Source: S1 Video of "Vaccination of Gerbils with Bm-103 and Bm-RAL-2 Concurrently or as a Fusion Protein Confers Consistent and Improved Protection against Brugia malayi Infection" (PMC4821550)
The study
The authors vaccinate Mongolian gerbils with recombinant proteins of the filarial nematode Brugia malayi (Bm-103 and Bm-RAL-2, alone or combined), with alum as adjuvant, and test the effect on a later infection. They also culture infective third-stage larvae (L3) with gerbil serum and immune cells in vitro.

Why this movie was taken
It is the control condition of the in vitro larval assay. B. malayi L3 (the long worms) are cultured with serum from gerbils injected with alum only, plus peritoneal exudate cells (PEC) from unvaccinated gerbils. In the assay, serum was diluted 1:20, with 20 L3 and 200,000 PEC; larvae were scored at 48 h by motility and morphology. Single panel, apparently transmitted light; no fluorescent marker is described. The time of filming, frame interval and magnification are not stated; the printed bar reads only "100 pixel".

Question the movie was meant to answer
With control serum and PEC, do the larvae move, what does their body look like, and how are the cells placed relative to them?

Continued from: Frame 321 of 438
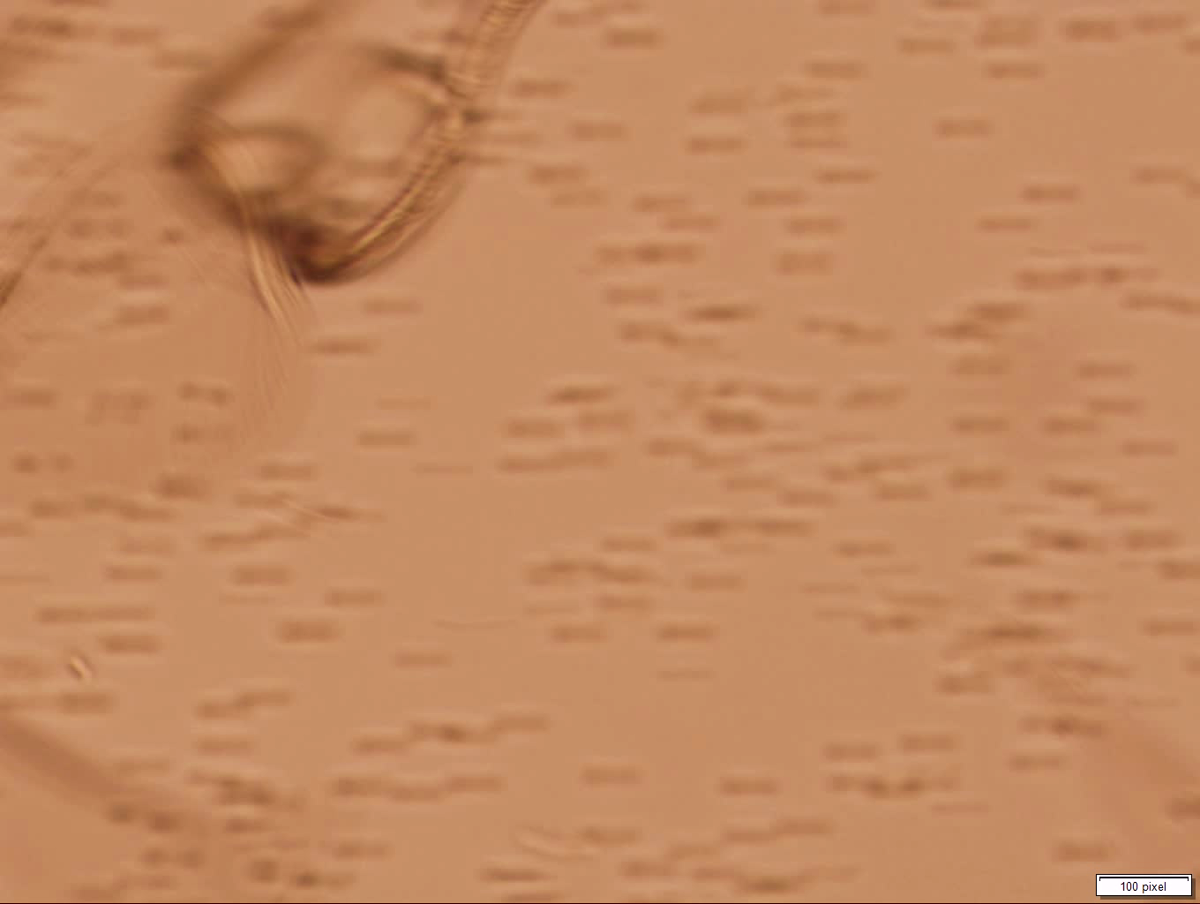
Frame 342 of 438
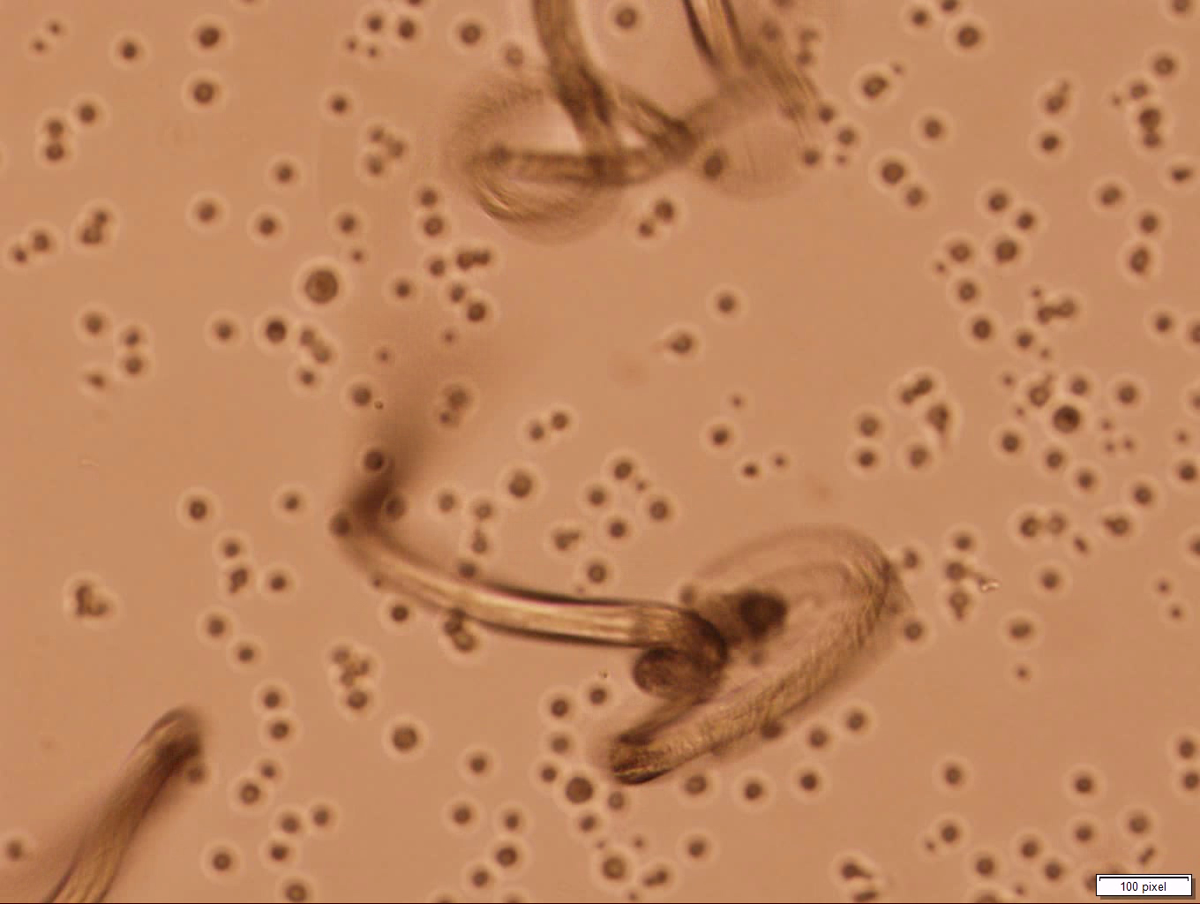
At least two larvae, and perhaps a third at the field's side, are now active in one stationary view. The central worm shows both of its slender ends at nearly the same moment as the upper one swings out a tapered end of its own, and one L3 cannot supply three. Once the field stops shifting, the central larva changes from a defocused band to a sharp open loop, then a hairpin, then strokes fast enough to leave several overlapping outlines, and finally a long arm with a tight curl and a swinging loop. Such rapid switching implies strong neuromuscular drive. The focused arm keeps a smooth outline and orderly lengthwise lines, so its body wall looks intact. The new dark mass inside the loop is probably body seen end-on, though carried cells are possible.

This larva also comes into focus with the settled cells, so separation in depth is not constant and some close approaches probably occur. Even so, cell groups along its path keep their arrangement, with neither a visible coat nor convergence. That modestly strengthens the case for weak adhesion in control serum, although fleeting contacts could also prevent attachment.

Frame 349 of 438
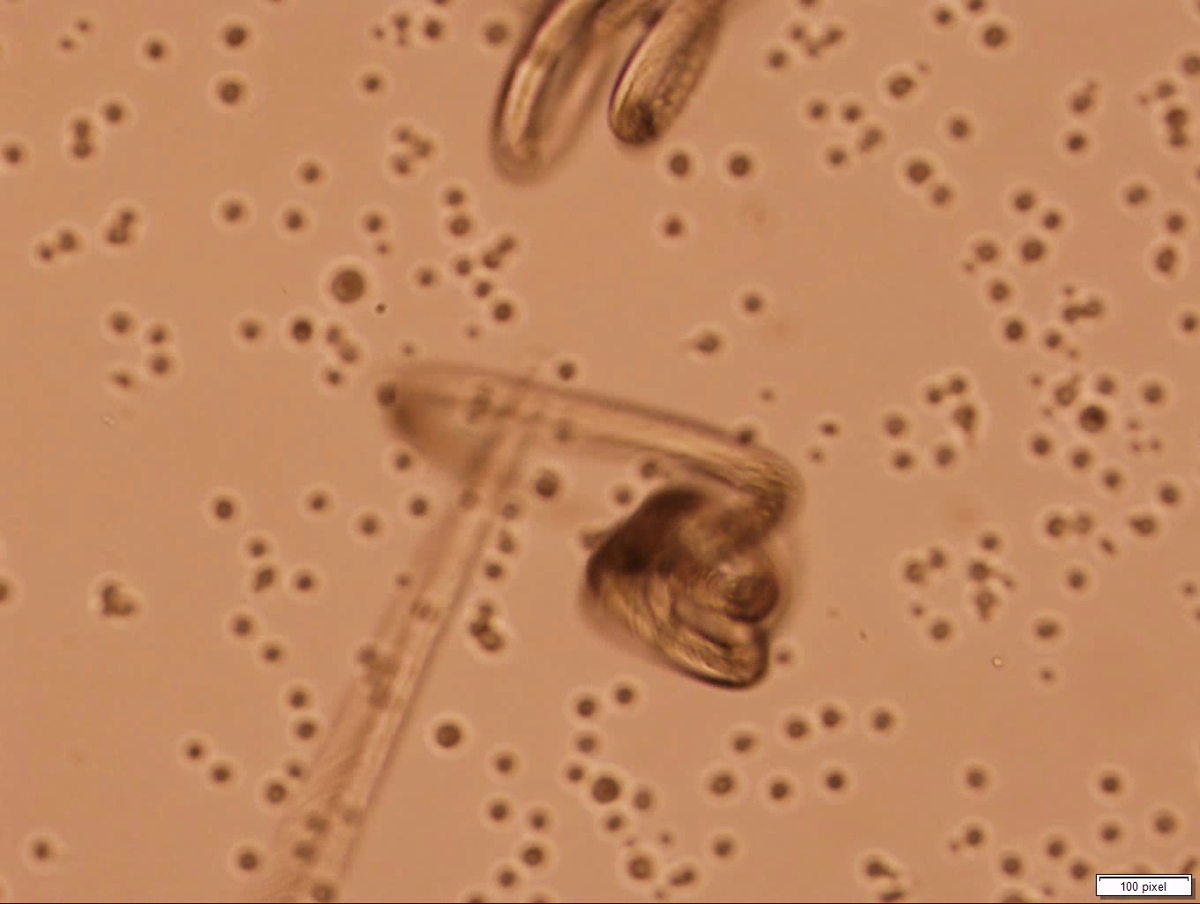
The central larva is gathering one half of its body into a compact knot while holding the other half out as a long arm, so its muscle is working differently along its length. The open loop twists across itself, then folds into tightly stacked bends, while the arm's far end lifts, hooks and turns back. Strong local shortening against internal pressure probably packs the bends; self-crossing rather than injury can explain the knot. The dark mass I questioned inside the loop was probably body seen end-on, because it clears as the loop opens and similar dark spots appear wherever folds tilt.

A second stretch straightens rapidly from a U-bend and reaches across the arm. It could be another larva or a length of a neighbouring one returning from outside the view, so it does not by itself add to the count.

Exudate cells beside the arm, including a small clump against its edge, stay with their neighbours when it swings away, strengthening the case for overlap or weak contact over firm adhesion in control serum.

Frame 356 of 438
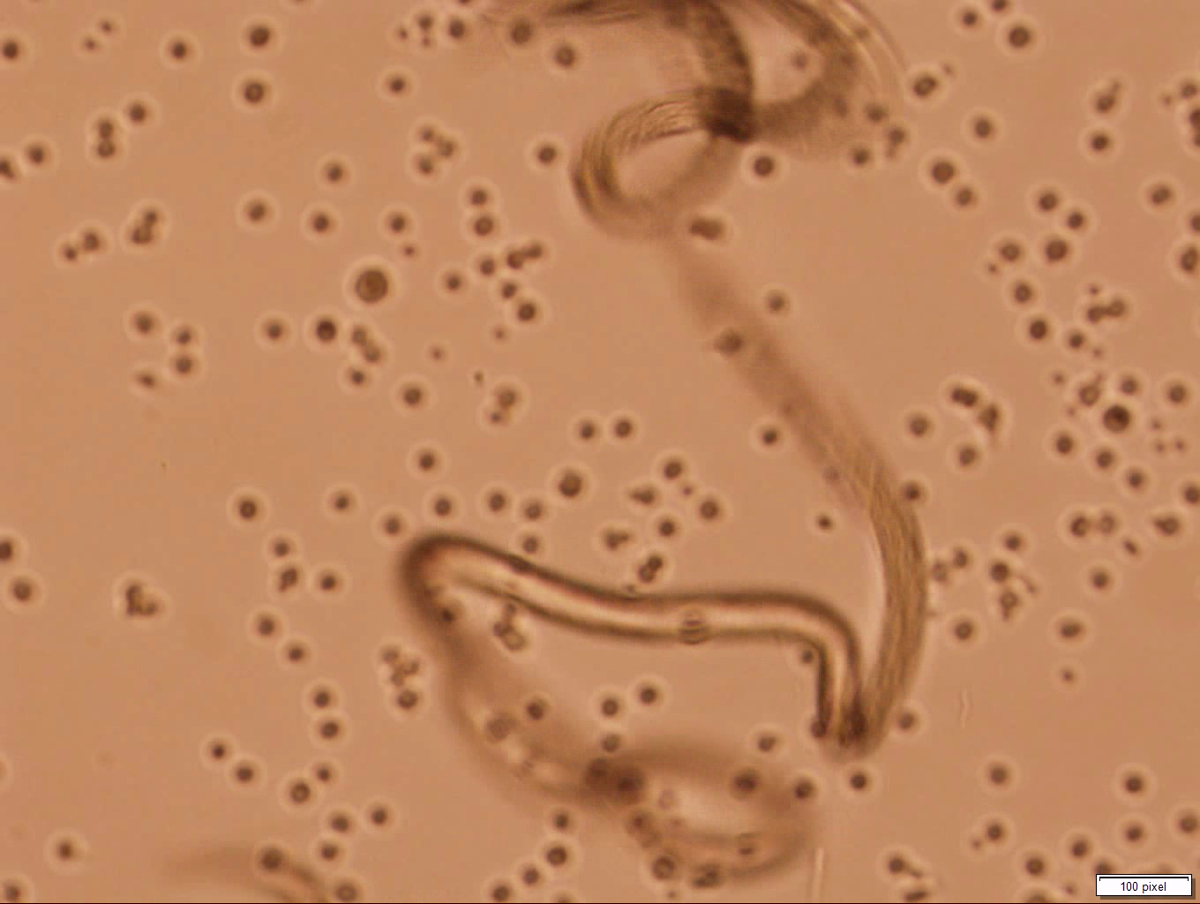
The central larva unpacks its knot within a few frames, so the tight folding was a reversible muscular posture. The stacked bends loosen and open into a wide arc, a sweep too fast to resolve follows, and the body then stretches out with a rounded shoulder and a sharp hairpin. Its straight section keeps a smooth, parallel-sided outline, with no kink left, which fits internal pressure and an elastic cuticle restoring shape once muscle relaxes. A dense round spot at one bend clears as the body turns, again probably body seen end-on. Meanwhile a neighbouring larva curls its paired folds into a ring.

Single exudate cells and small clumps lie uncovered where the knot had been, and the surrounding cells keep their pattern apart from a small shift of the whole view. The small projection on the knot's edge was probably one of these clumps. Even this compact, prolonged contact or overlap left no visible cell coat, modestly supporting weak adhesion in control serum.

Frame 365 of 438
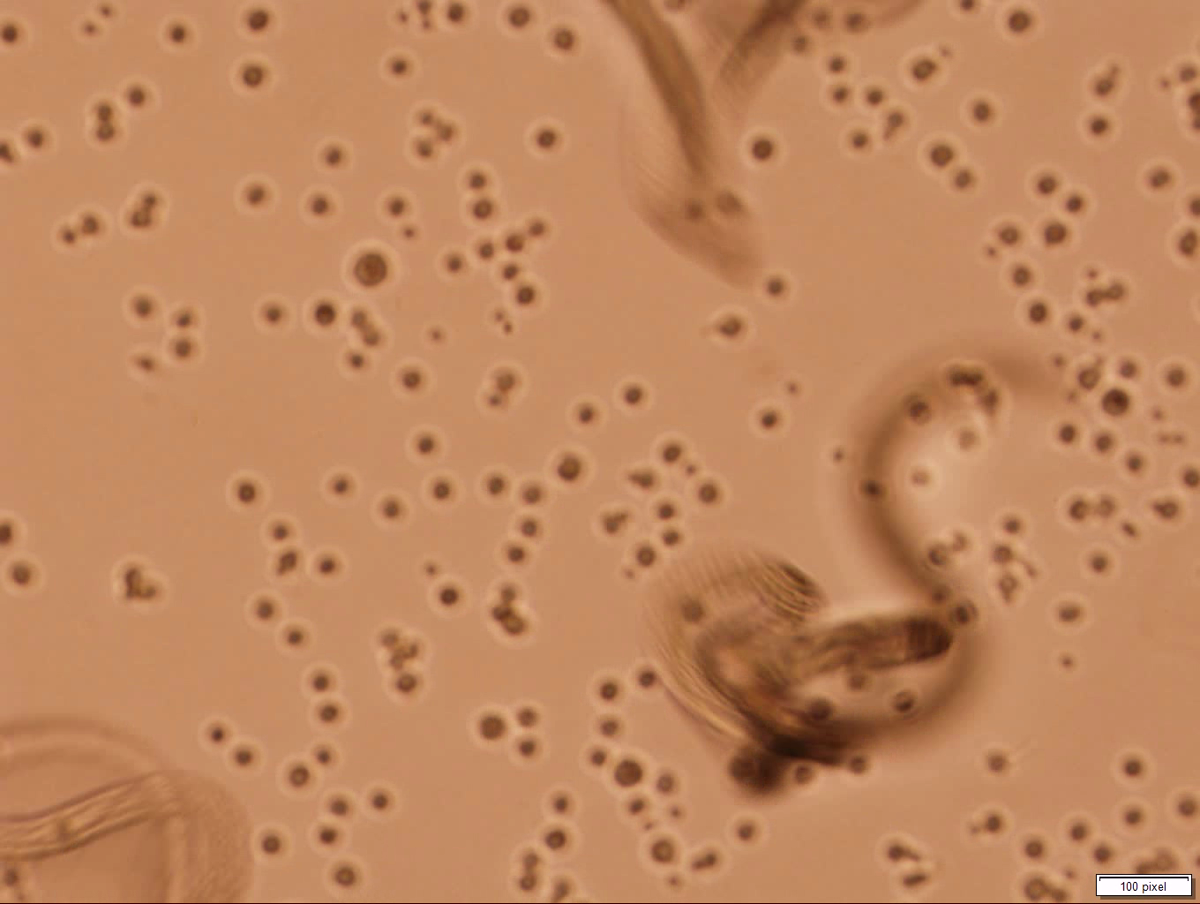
The central larva stays highly active, reversing from extension to compact folding within a few frames. The hairpin collapses, and the body opens into a broad arc with one long arm reaching outward past the edge of the view. It then curls into deep hooks and packs into a tangle, probably as local muscle contraction shifts along a pressurised body. A seemingly separate bar with two dark ends appears just before the tangle. It follows on from a longer band, so it is probably the in-focus part of a body whose ends lift away, not a fragment. Another folded larva re-forms its loops and thrusts a bend toward the centre, while a third stretch loops at the edge of the view, which again favours several worms.

Most exudate cells keep their pattern and reappear uncoupled from the larva, still without a coat. A small dark body near the strokes does shift relative to its neighbours, probably stirred by the worm, so not everything here is firmly settled. The tangle's dark knob could be body end-on or a cell clump.

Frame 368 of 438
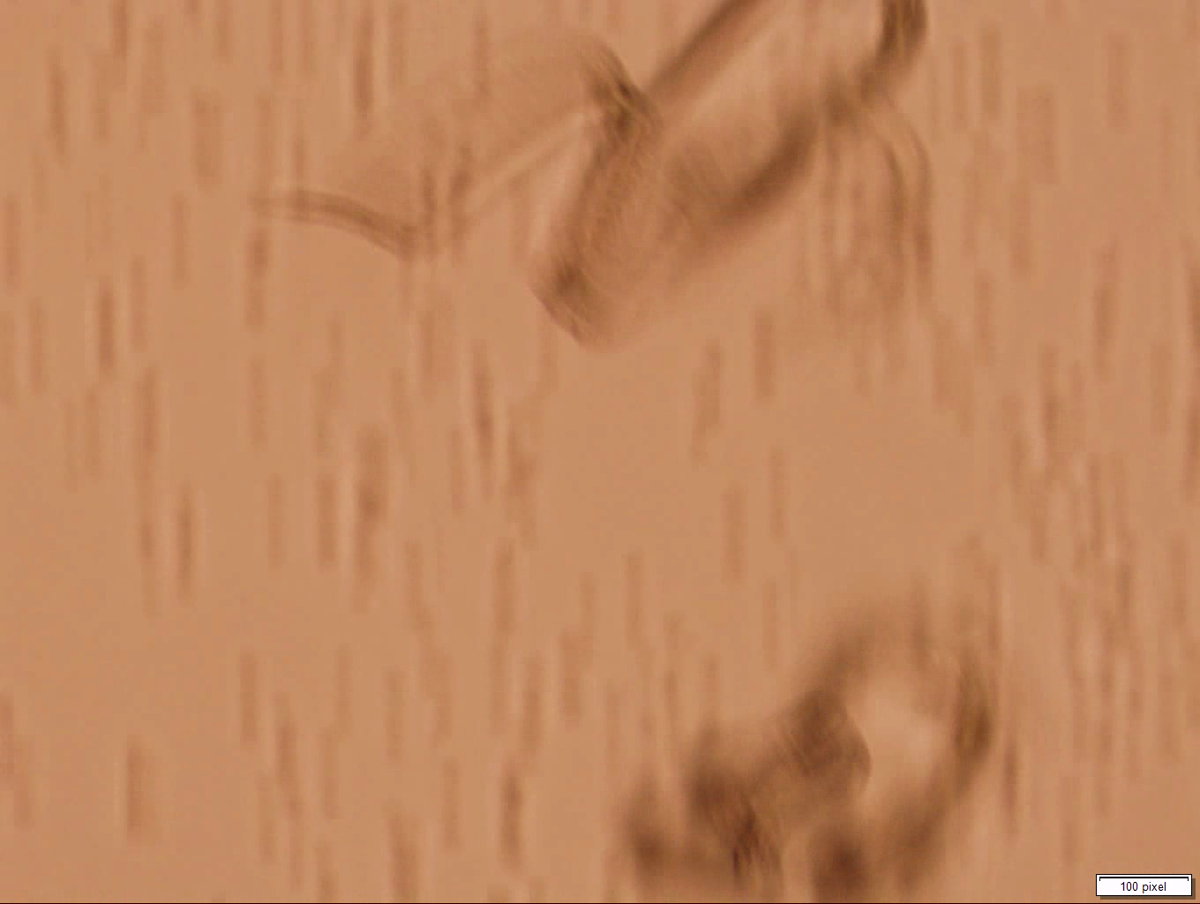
The central larva tightens its tangle into a compact ring while another, across the field, thrashes just as hard, so strong neuromuscular drive persists in bodies bending independently. Over two frames the tangle's loose loops draw into stacked folds and then close into a ring whose focused bands keep orderly lengthwise lines, probably by strong one-sided muscle contraction against internal pressure. Meanwhile the other body shows a smooth tapered end and a blunt bend, then a steep fold with a slender part lashing. The looped body at the opposite edge withdraws within a frame, again favouring several worms.

The dark knob I left open was probably body seen end-on: it does not persist as a fixed lump, and dark spots form elsewhere as the folds turn. Before the view moves, cells crossing the defocused arc hold their places, so they are overlapping rather than attached. The later vertical streaks are view movement, so the last frame cannot be used to judge attachment.

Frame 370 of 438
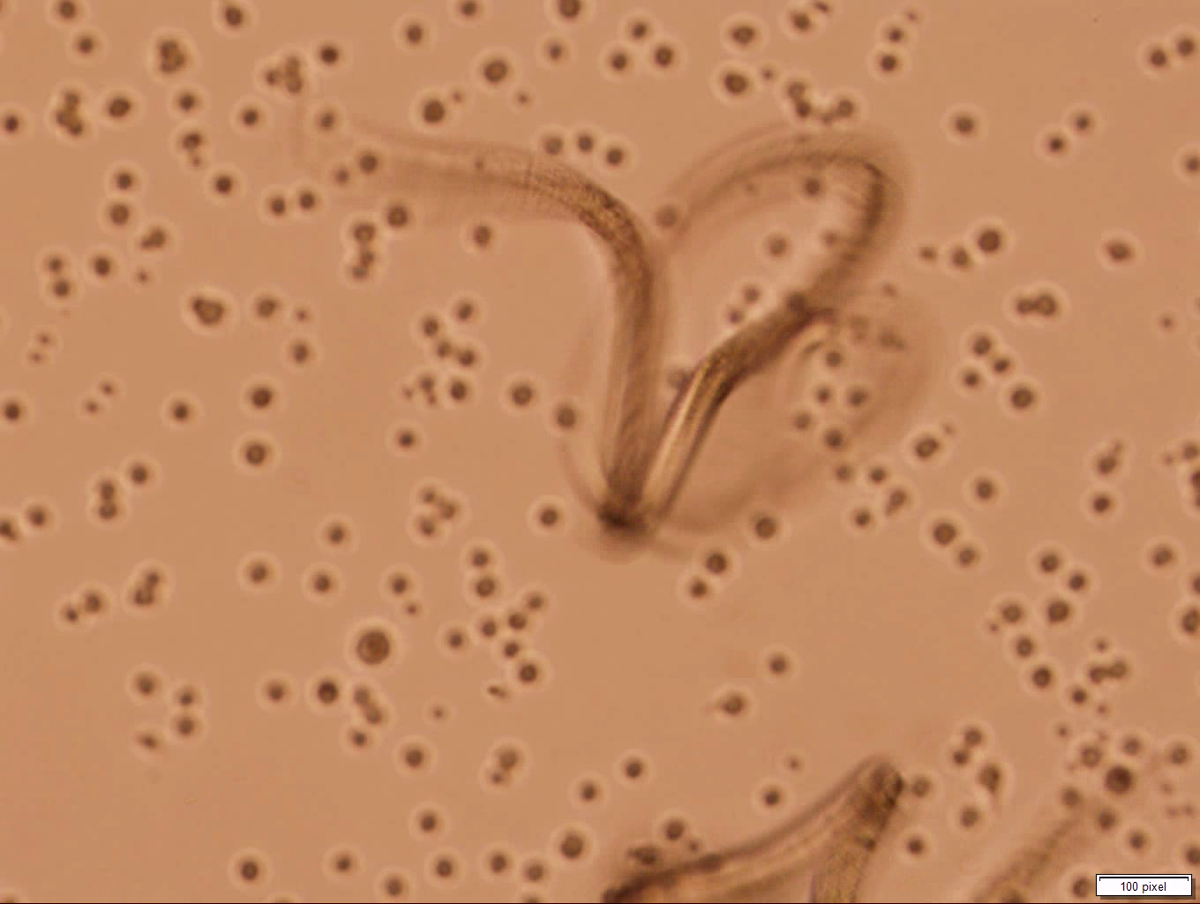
The upper larva redistributes its bending within two frames, trading a many-curved posture for a sharp V. At first a narrow fold, an S-shaped loop and separate arcs lie close together. Then two long arms meet at a tight apex, one reaching out in a smooth curve and the other hooking back. Faint outlines around the hook show strokes continuing within the exposure, so parts of the body are held by sustained contraction while others lash. The apex is probably a strong flexure seen partly end-on. All of this could be one L3 crossing itself or two entwined. At the lower edge, probably where the ringed larva was carried by the view shift, a body now shows an elbow with two arms, so that ring may have opened.

With the field still, exudate cells inside the swept area are round and mostly sharp, and no sheath coats the arms. A few small bodies beside the hook are smeared, perhaps stirred or seen through moving tissue. This again fits weak adhesion in control serum.

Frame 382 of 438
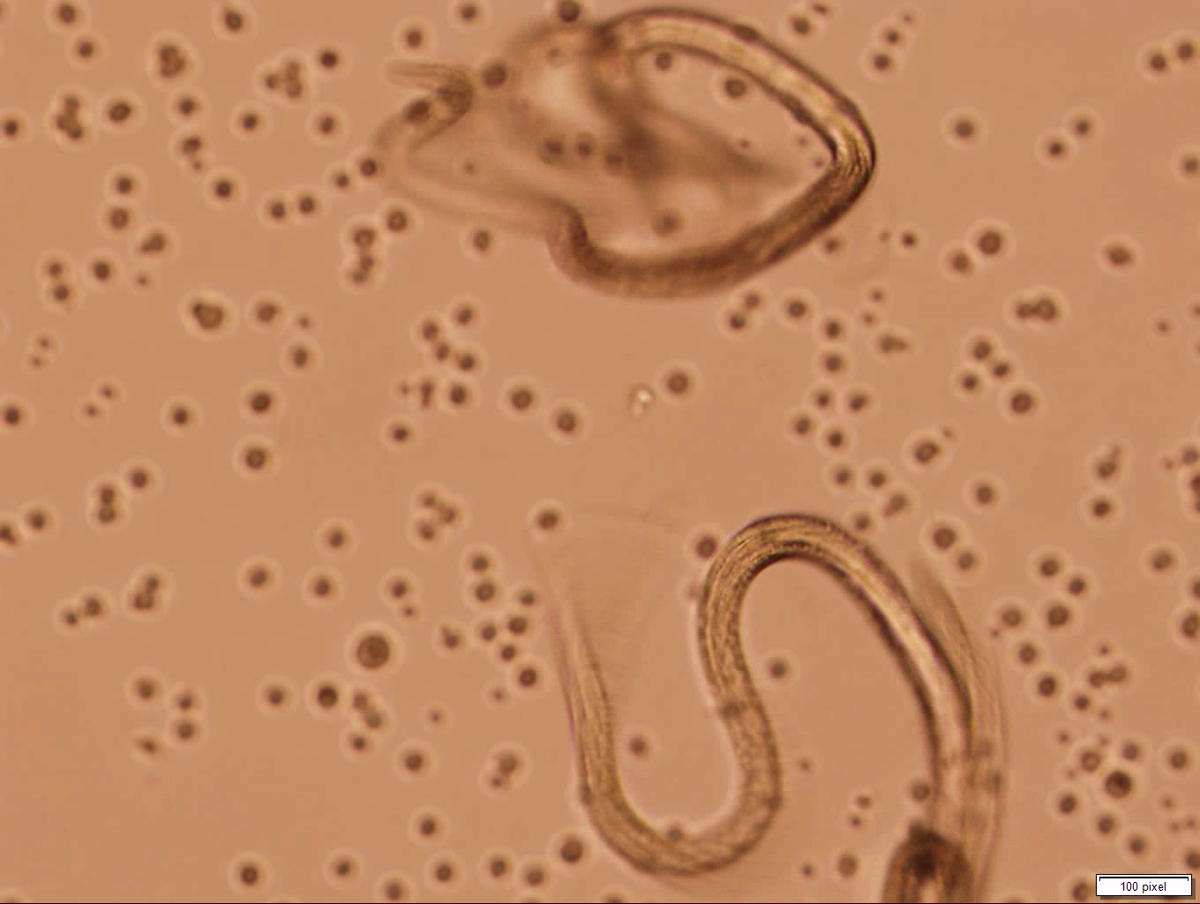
The two larvae keep reshaping independently in a still field, so sustained neuromuscular drive, not view movement, produces these postures. The upper larva's V gives way to stacked folds, then a long loop with a tight end curl and sharp elbow, and finally a broad loop partly out of focus. When the folds are sharp, most of the body seems to follow one path, favouring a single self-crossing L3 over the entwined pair I left open. The lower larva closes a ring, reopens it, crosses itself and unrolls into a smooth S with a lashing, tapered end. A slender end also dips into the side of the field; it may be a third larva, or the far end of one of these two. Opposite bends in one body imply muscle on both sides contracting in different regions, and its orderly lengthwise lines suggest an intact body wall.

Exudate cells uncovered where the V had been, and a row of three now beneath the upper loop, keep their places. A small refractile particle drifts past them, probably in currents the worms stir, so the cells are probably settled. Control serum still yields no visible coat or convergence.

